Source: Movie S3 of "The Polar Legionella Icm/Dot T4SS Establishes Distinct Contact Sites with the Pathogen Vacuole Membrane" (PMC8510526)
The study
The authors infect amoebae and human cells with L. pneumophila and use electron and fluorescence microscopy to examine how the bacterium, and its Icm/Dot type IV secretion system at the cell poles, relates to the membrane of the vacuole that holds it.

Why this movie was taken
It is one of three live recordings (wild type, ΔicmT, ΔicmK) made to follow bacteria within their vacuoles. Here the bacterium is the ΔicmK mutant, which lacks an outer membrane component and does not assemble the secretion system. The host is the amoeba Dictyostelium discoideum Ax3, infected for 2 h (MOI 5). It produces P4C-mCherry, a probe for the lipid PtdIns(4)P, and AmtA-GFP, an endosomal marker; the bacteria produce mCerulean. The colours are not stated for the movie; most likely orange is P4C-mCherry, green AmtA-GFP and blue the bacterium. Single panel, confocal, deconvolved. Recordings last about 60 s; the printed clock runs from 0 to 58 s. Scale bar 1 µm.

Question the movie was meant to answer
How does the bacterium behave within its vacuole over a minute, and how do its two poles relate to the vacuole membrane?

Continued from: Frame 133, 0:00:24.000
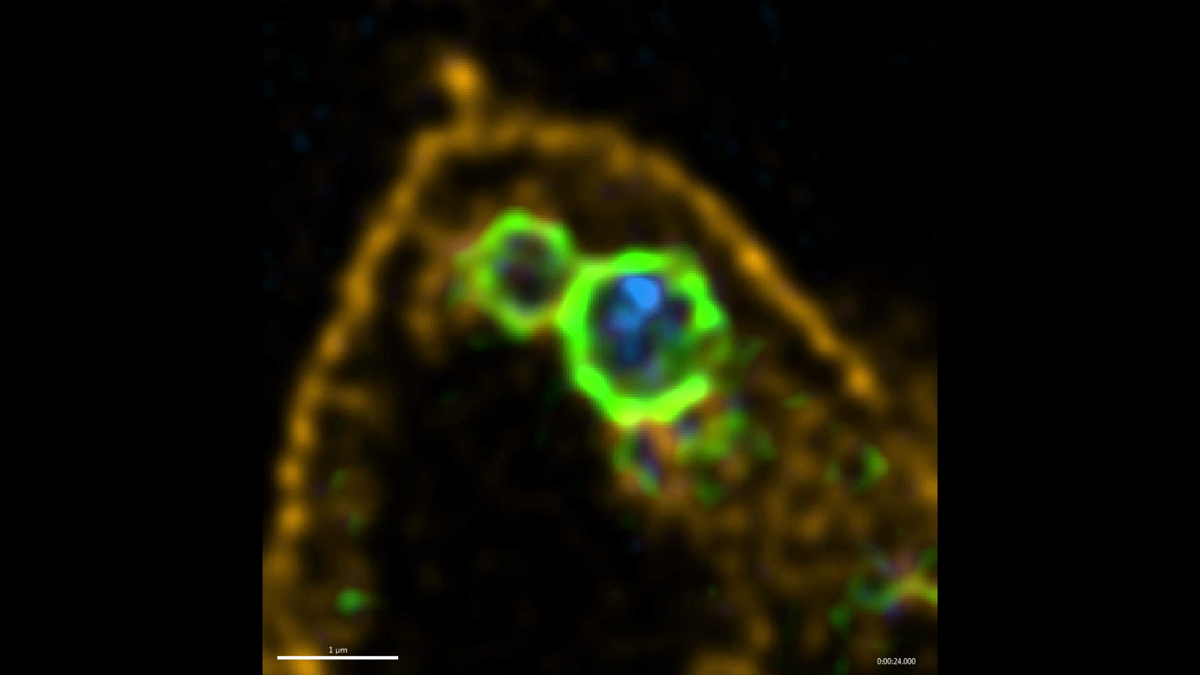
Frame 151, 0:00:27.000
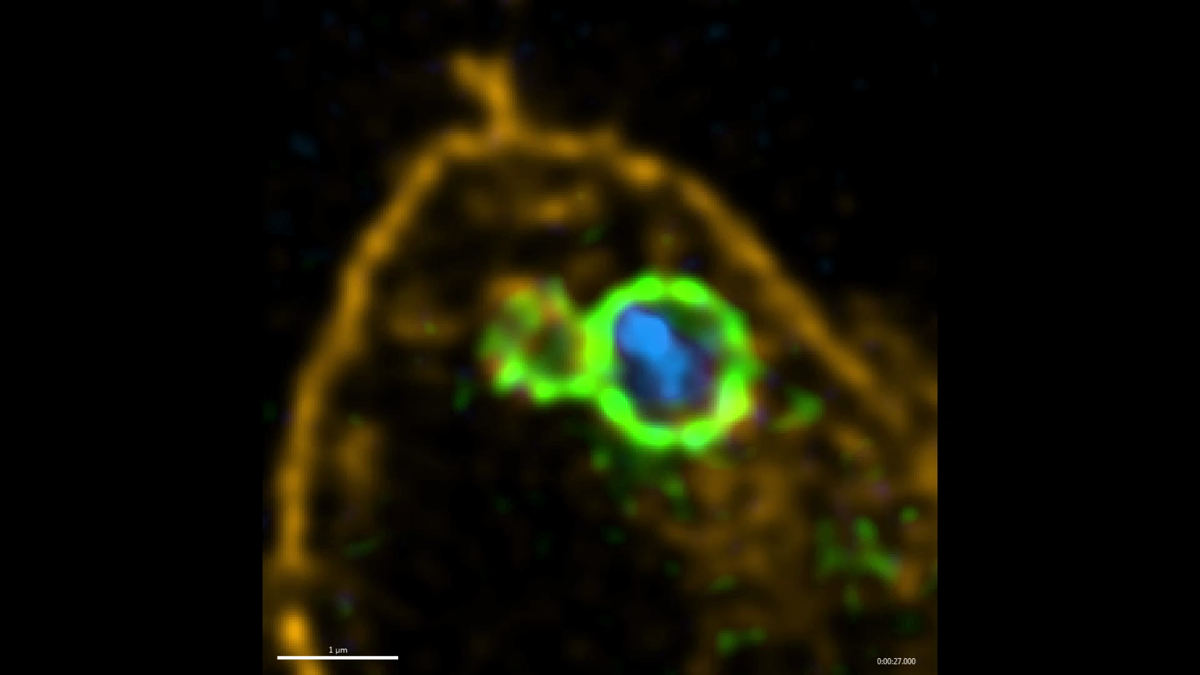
The host moves the bacterium's vacuole and its docked neighbour as a unit. Both hold their places until 26 s; within the next second the vacuole travels about 0.35 µm deeper and the neighbour about 0.6 µm, swinging the pair roughly 15–20° while their AmtA-bright contact persists. Staying joined through this step strengthens the case for tethering or an out-of-plane connection over chance proximity. The plasma membrane nearby barely shifts, so motor pulling or cytoplasmic flow is likely. No opening is visible, and the neighbour ends fainter with P4C patches, probably obliquely cut.

The ΔicmK bacterium moves before the pair turns. Between 25 and 26 s its compact mCerulean body shifts about 0.2 µm from the tip-ward wall toward the neighbour-facing wall, so in-plane rolling of the pair cannot explain it, though a changing tilt might. By 27 s it is a slanted rod about 0.9 µm long, one end near the AmtA membrane and the other about 0.15 µm short. This favours a mobile bacterium, without excluding brief polar contact.

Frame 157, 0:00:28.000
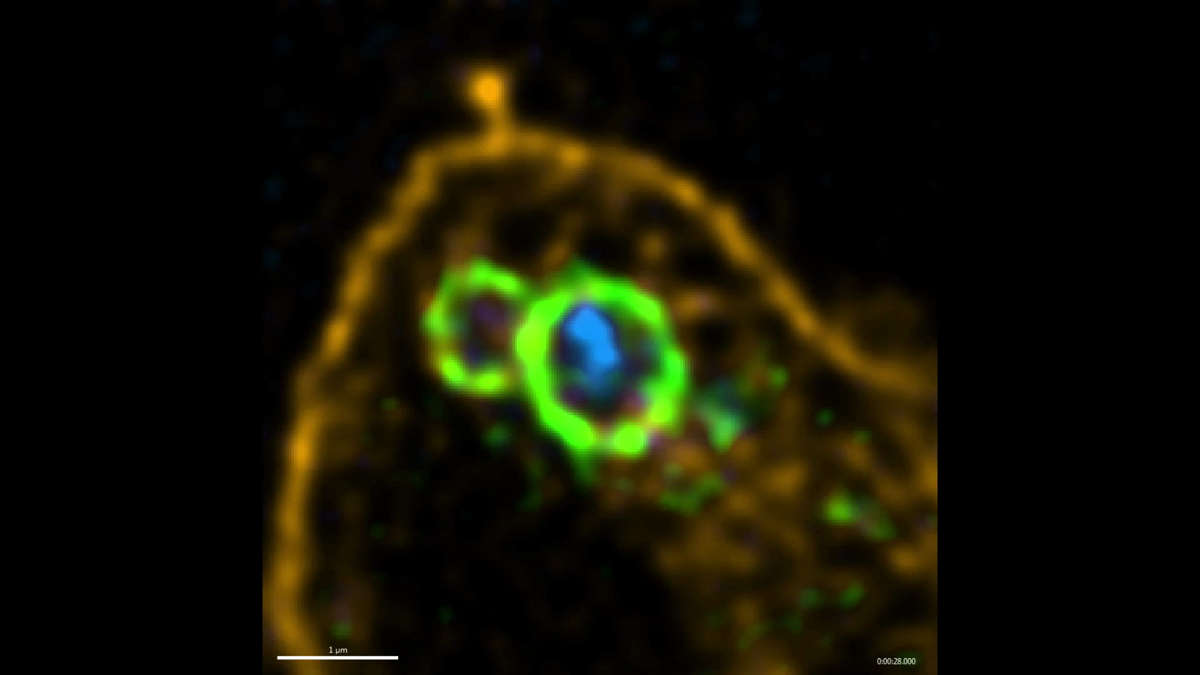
The host carries the bacterium's vacuole and its docked neighbour together away from the nearby flank. Both travel about 0.5 µm in one second and keep their AmtA-bright contact, while the cell tip and opposite flank barely move. This second joint step further supports tethering. A small AmtA-bearing body beside the vacuole appears to make a similar shift; if it is the same one, cytoplasmic flow becomes more plausible, though motors pulling linked compartments would also fit.

The neighbour is again an AmtA ring with a dark lumen and little P4C, so its earlier patches probably came from an oblique cut or an overlying membrane. AmtA still separates the two lumens, giving no sign of fusion.

The ΔicmK rod is largely carried along. It turns only about 10–15°, much like the pair, so this says little about independent tumbling. One end stays near the tip-ward wall, while the dim other end stops about 0.25 µm short of the deeper wall. Anchoring at both poles is not evident, but rod tilt leaves it untested.

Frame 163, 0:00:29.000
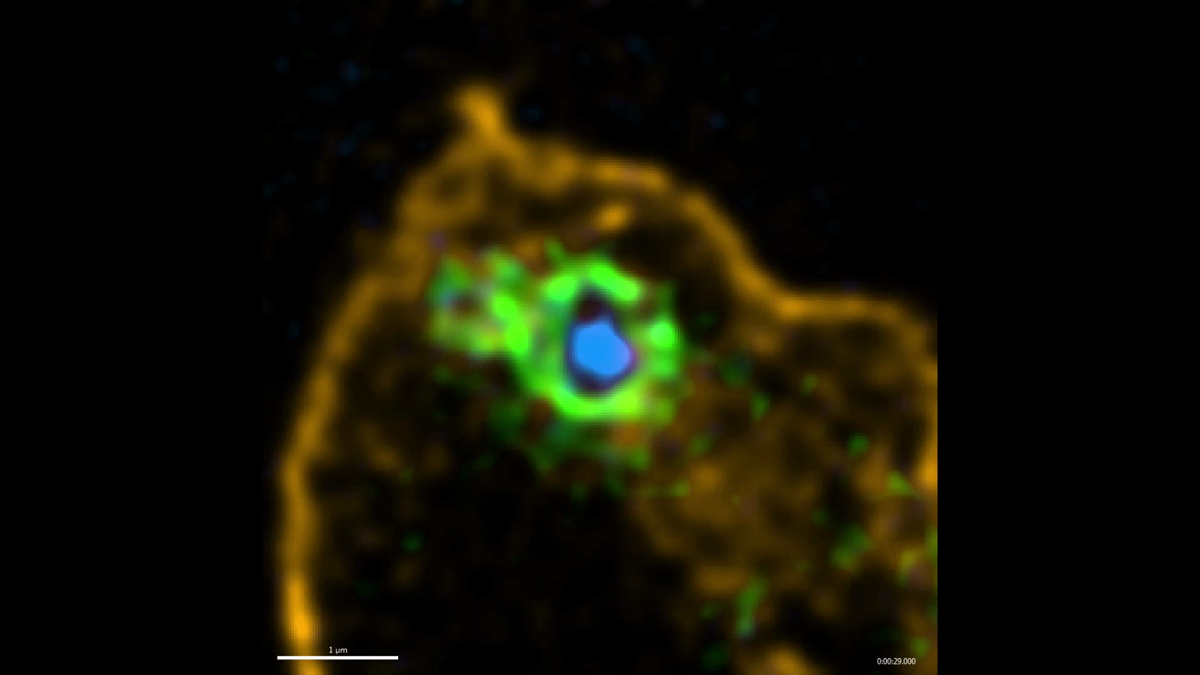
The ΔicmK bacterium is probably standing nearly on end in its vacuole. Within one second its mCerulean profile goes from a slanted rod about 0.7 µm long to a bright, rounded body about 0.5 µm across, close to the width of a *Legionella* cell. The end that lay near the tip-ward wall is gone, and about 0.2 µm of dark lumen now separates the bacterium from that wall. This fits a rod that can turn freely, although the vacuole rolling with its contents would look the same. Both poles probably lie above and below the plane, so their contact with membrane cannot be tested.

The vacuole's joint travel with its neighbour stops, with at most a 0.2 µm shift back toward the tip. A bright AmtA streak still separates them, but the neighbour is patchy and the vacuole's lumen narrower inside a diffuse AmtA wall, suggesting a more oblique section. The host's outline changes too: one flank bulges outward beyond a new indentation and the tip projection broadens, through protrusion or a depth shift.

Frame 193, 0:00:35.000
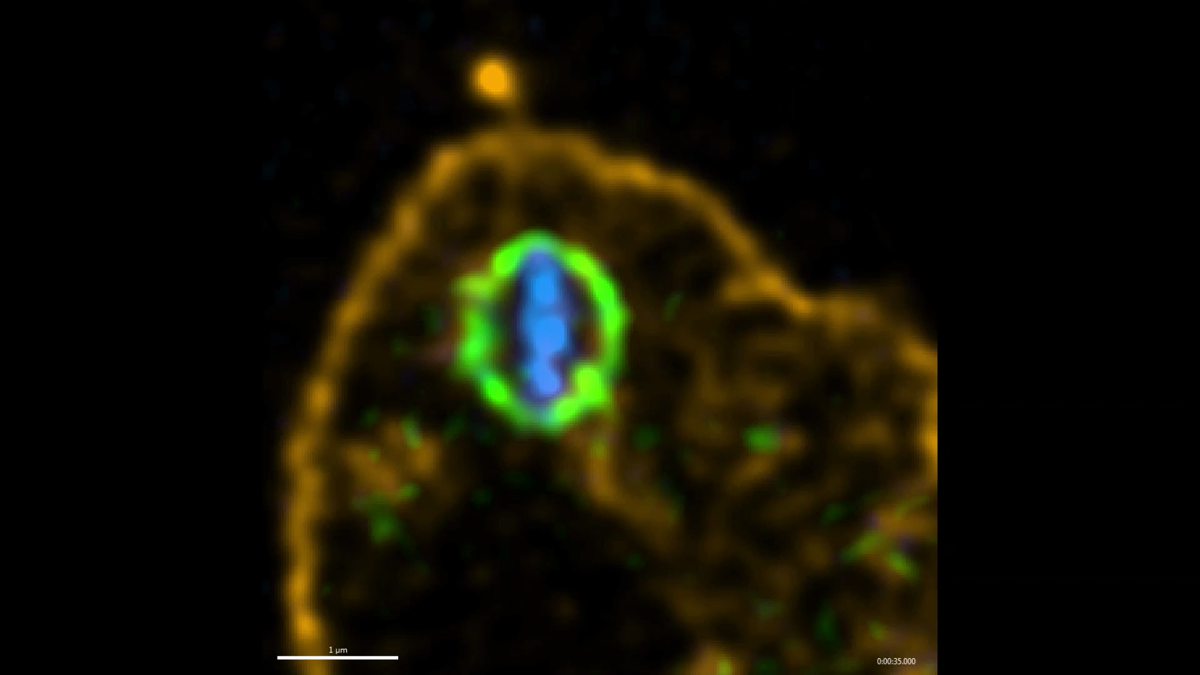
The ΔicmK bacterium turns from nearly end-on to lying lengthwise across its vacuole. Its compact mCerulean profile at 31 s becomes a rod about 0.9 µm long by 32 s, then one about 1.25 µm long with both ends meeting the AmtA wall at 34–35 s. Lengthening at near-constant width fits a rod tilting into the plane, not growth, though rolling of the whole vacuole remains possible. A bacterium without an assembled secretion system can therefore bring both poles to the membrane, so tight fit alone may explain bipolar proximity; attachment is unresolved. By 35 s the vacuole is oval along the rod, about 1.4 by 1.65 µm, as if the wall were shaped by its cargo.

The AmtA-bearing neighbour is a clear ring at 31 s, breaks into patches separated from the vacuole, and is gone by 35 s. This favours undocking or leaving the section over fusion, though the slightly larger vacuole keeps fusion open. The vacuole drifts about 0.45 µm toward the flank on that side, half of it in the last second, and stays P4C-poor.

At the host's tip, the P4C-bright knob loses its visible stalk: from 33 s a dark gap separates it from the plasma membrane. The host may be shedding a membrane bead, but a thin stalk could continue out of plane.

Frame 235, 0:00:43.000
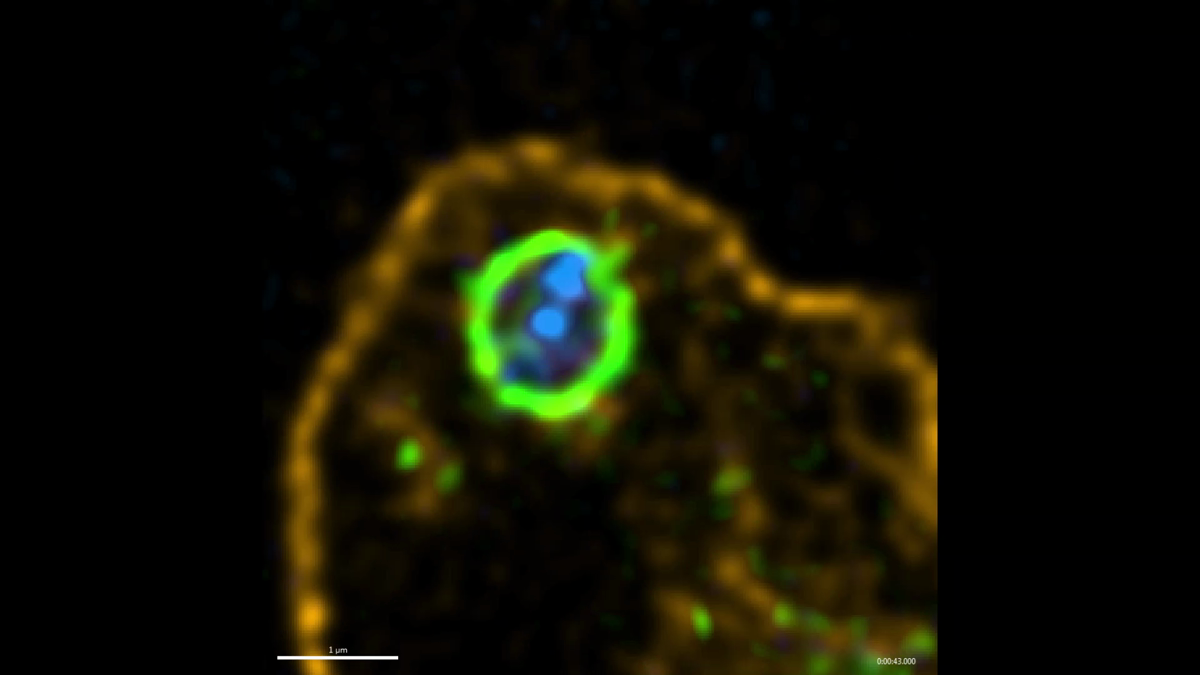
The ΔicmK bacterium again leaves its lengthwise position, while the host holds the vacuole almost still. Both ends of the mCerulean rod stay at or near the AmtA wall until about 38 s. Its deeper half then fades, by 41 s only dim, mottled signal remains, and at 43 s a bright end abuts the tip-ward wall with fainter signal trailing obliquely toward the deeper wall. The axis now slants roughly 40° from its course at 37 s. Part of the dimming may be a depth shift: at 41–42 s one host flank draws in by about 0.5 µm and is back at 43 s. The fade begins before that, however, and the outlines at 37 and 43 s match closely around a sharp AmtA ring, so the rod has probably pivoted, although rolling of the whole vacuole could look the same. Bipolar proximity lasted several seconds without becoming permanent.

The vacuole stays oval even when no rod spans it, which weakens my suggestion that the cargo shaped its wall. It does not enlarge and the neighbour does not return, so fusion gains no support. A P4C-bearing vesicle passes nearby at 36–37 s without visibly merging, and the vacuole stays P4C-poor.

The P4C-bright knob stays just outside the host's tip until 41 s, appears larger and about 1 µm or more away at 42 s, and is gone at 43 s. It has either drifted off or left the section.

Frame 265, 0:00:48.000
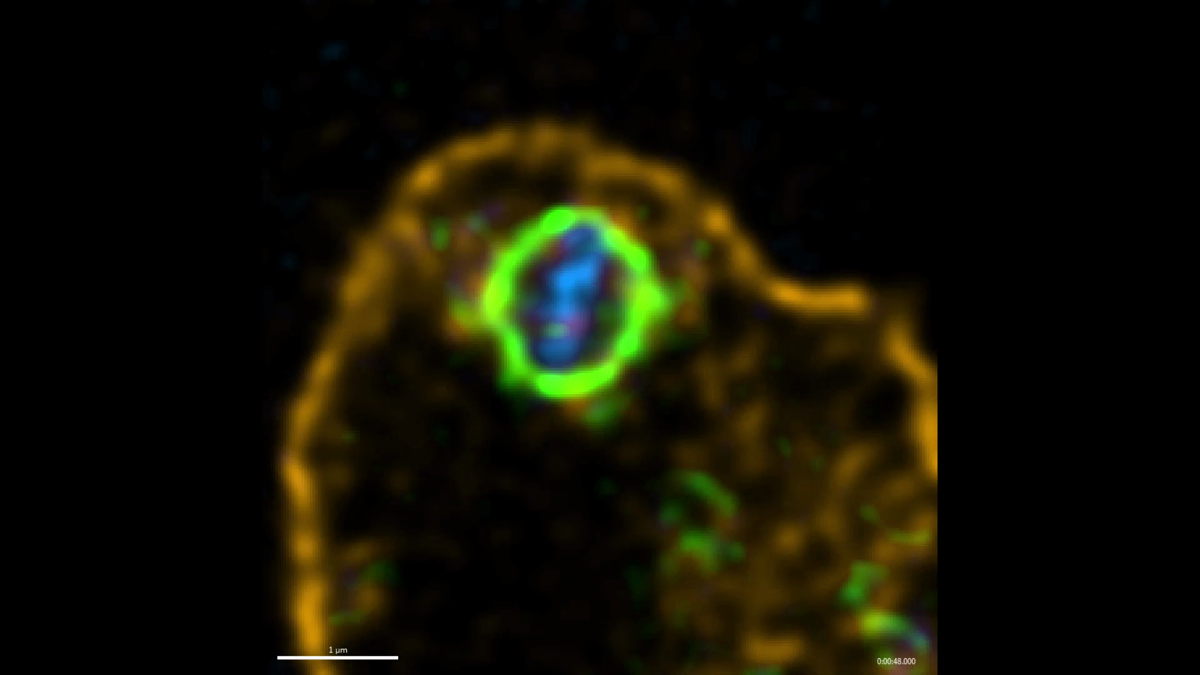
The ΔicmK bacterium settles again along the oval vacuole's long axis. From 44 s to 48 s the mCerulean rod keeps a similar shallow slant and ends about 1.1 µm long. Its tip-ward end stays within about 0.1 µm of the AmtA wall throughout, whereas its dimmer deeper end stops roughly 0.2–0.4 µm short, with only fainter mCerulean reaching further. The tip-ward half is brighter until 47 s, so the rod is probably tilted and its deeper pole lies partly out of plane. Clear proximity is therefore one-sided here, and the other pole is untested. A steady spell of about four seconds without an assembled secretion system suggests that the vacuole's fit can guide orientation, perhaps with short-lived adhesion at one pole; contact itself remains unresolved. It also tempers the picture of continual tumbling.

The vacuole drifts about 0.25 µm toward the tip and one flank while the tip membrane advances slightly, so cytoplasm moving with the cell front could carry it. Small AmtA- and P4C-bearing bodies appear against both flanks from 45 s, with AmtA spurs on the wall at 46–47 s. They may be docking endosomes or membrane tubules. The vacuole keeps its size and stays P4C-poor, giving no evidence of fusion.

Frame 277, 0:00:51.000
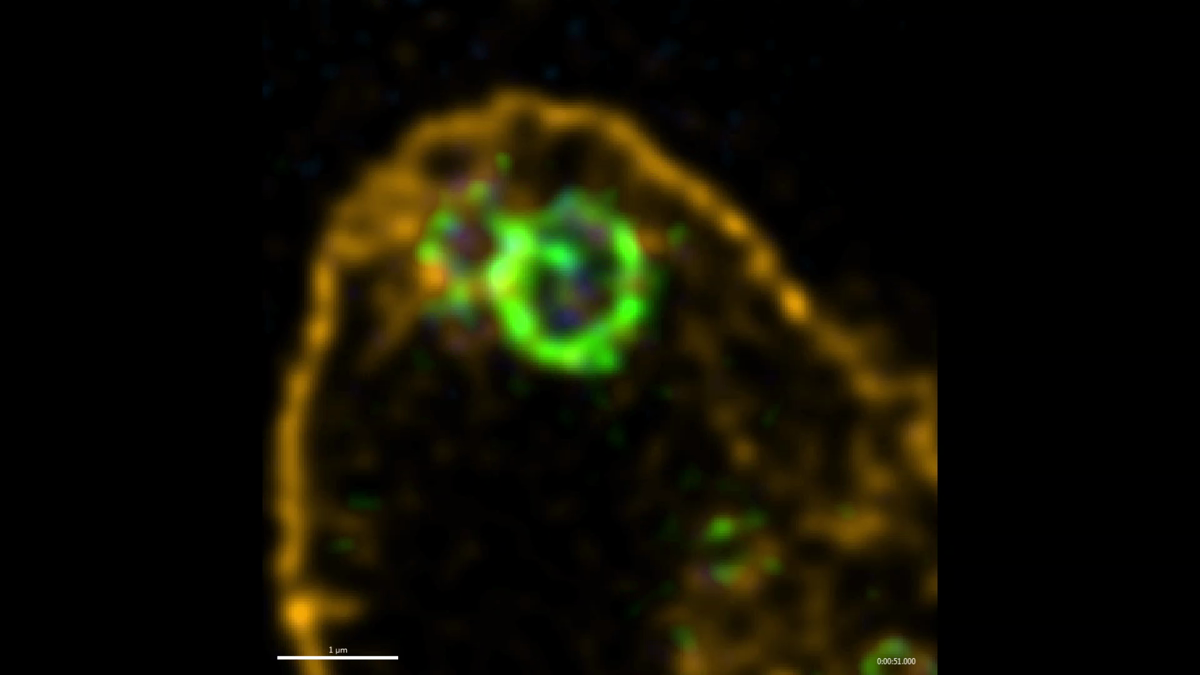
The ΔicmK bacterium gives up its lengthwise, bipolar position again, or is lost from the section. At 49 s patchy mCerulean still runs along most of the vacuole, but by 51 s only faint traces remain, so neither pole can be placed. The AmtA ring is also slightly smaller, about 1.3 by 1.45 µm, with a faint tip-ward wall and an AmtA streak inside. That points to an off-centre cut more than to the rod tumbling, and gives no test of anchoring.

On one flank, the small AmtA- and P4C-bearing bodies give way to a beaded ring around a small dark lumen, pressed against the vacuole. This favours a docked endosome over tubules there, though whether it is the earlier neighbour is unknown. The thick shared wall still separates the lumens, so fusion is not shown; its P4C may belong to either membrane.

The host's tip lies about 0.25 µm further out and the indented flank has straightened, consistent with protrusion or a depth change.

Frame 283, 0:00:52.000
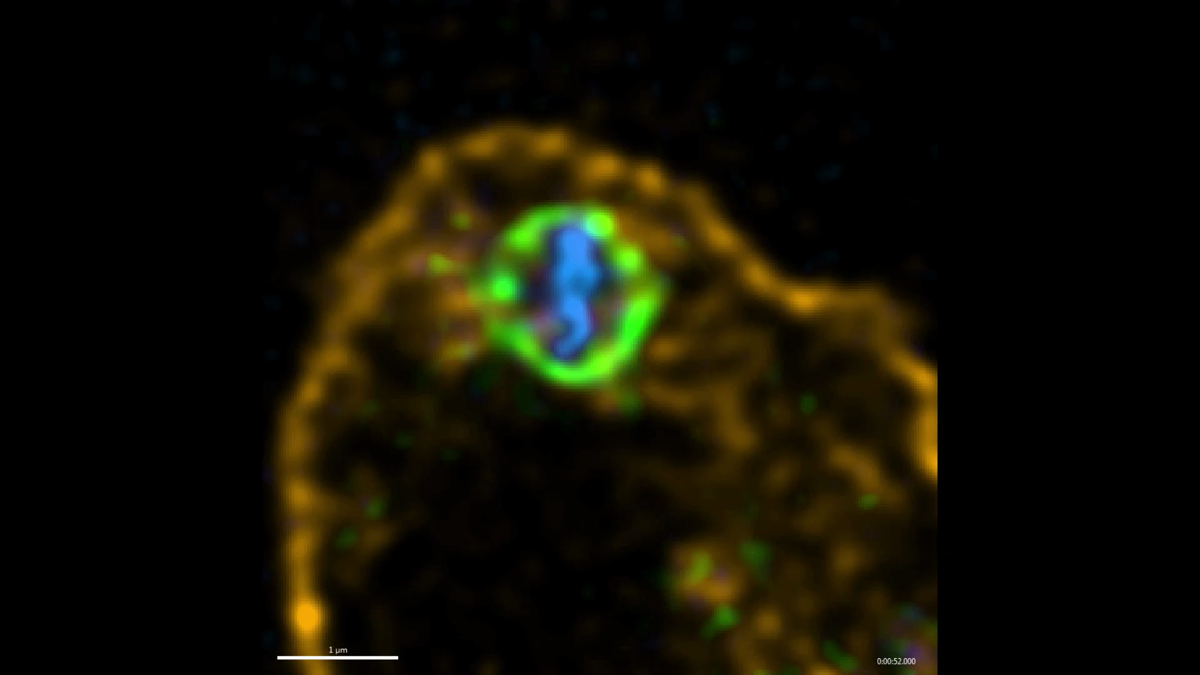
The ΔicmK bacterium is back across its vacuole within one second, as a mCerulean rod about 1.15 µm long. Its tip-ward end meets the AmtA wall and its deeper end stops within about 0.1 µm of it, while both flanks stay clear. The vacuole has barely moved, yet its AmtA ring is complete again and about 1.5 µm across. This supports the off-centre cut I favoured at 51 s, so that disappearance should not count as tumbling. The narrower, hooked deeper half probably reflects tilt or uneven signal, since a rigid rod is unlikely to bend this way. Bipolar proximity without an assembled secretion system again fits close confinement, with attachment unresolved.

The docked neighbour's ring is reduced to scattered AmtA and P4C spots. The host's tip lies about 0.3 µm further in and one flank now bulges, so a depth shift explains these changes better than undocking or fusion. The AmtA wall stays mostly P4C-poor.

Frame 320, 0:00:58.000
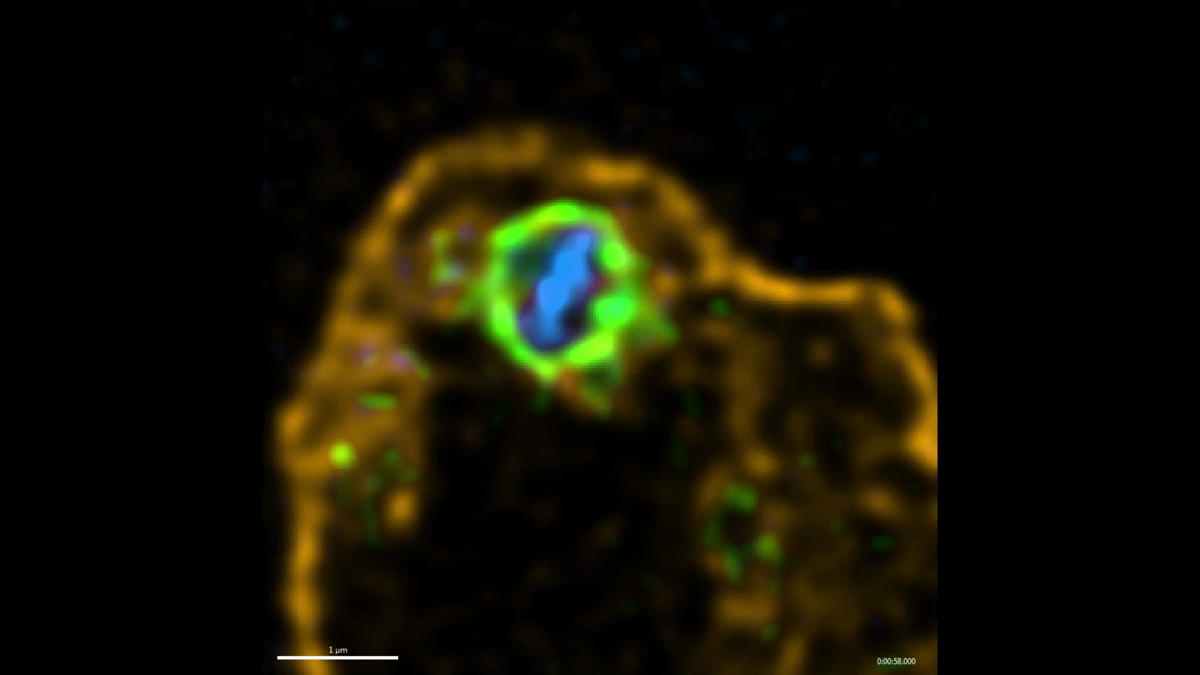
The ΔicmK bacterium ends the minute as it has spent much of it, lying across a closely fitting vacuole. By 53 s the AmtA wall is already narrower around the rod, and at 54–55 s the mCerulean signal becomes patchy while the wall looks ragged, suggesting an off-centre cut or a wall indented by neighbours. By 56 s the rod is bright again, slanted about 25° from its course at 52 s, with both ends near the wall. At 57 s its visible length falls from about 1.0 to 0.8 µm, leaving lumen beyond the tip-ward end and a narrower gap at the deeper one, and by 58 s both ends approach the wall again. That looks more like brief tilting than release of both poles, since the rod is nearly as long as the lumen. The turn by 56 s fits loose confinement, but tilt and rolling still prevent a test of attachment.

Endosomal traffic continues around the nearly stationary vacuole. Small AmtA-bearing loops, one enclosing P4C signal at 57 s, abut its flank and deeper wall, but no opening shows fusion. P4C along the wall rises by about a third at 53–56 s while AmtA there falls, to about half the plasma-membrane P4C level; crowding vesicles explain this better than lasting lipid gain. A P4C-rich cluster with AmtA gathers beneath one host flank at 55–56 s, then spreads out, perhaps as endosomes disperse or leave the section.

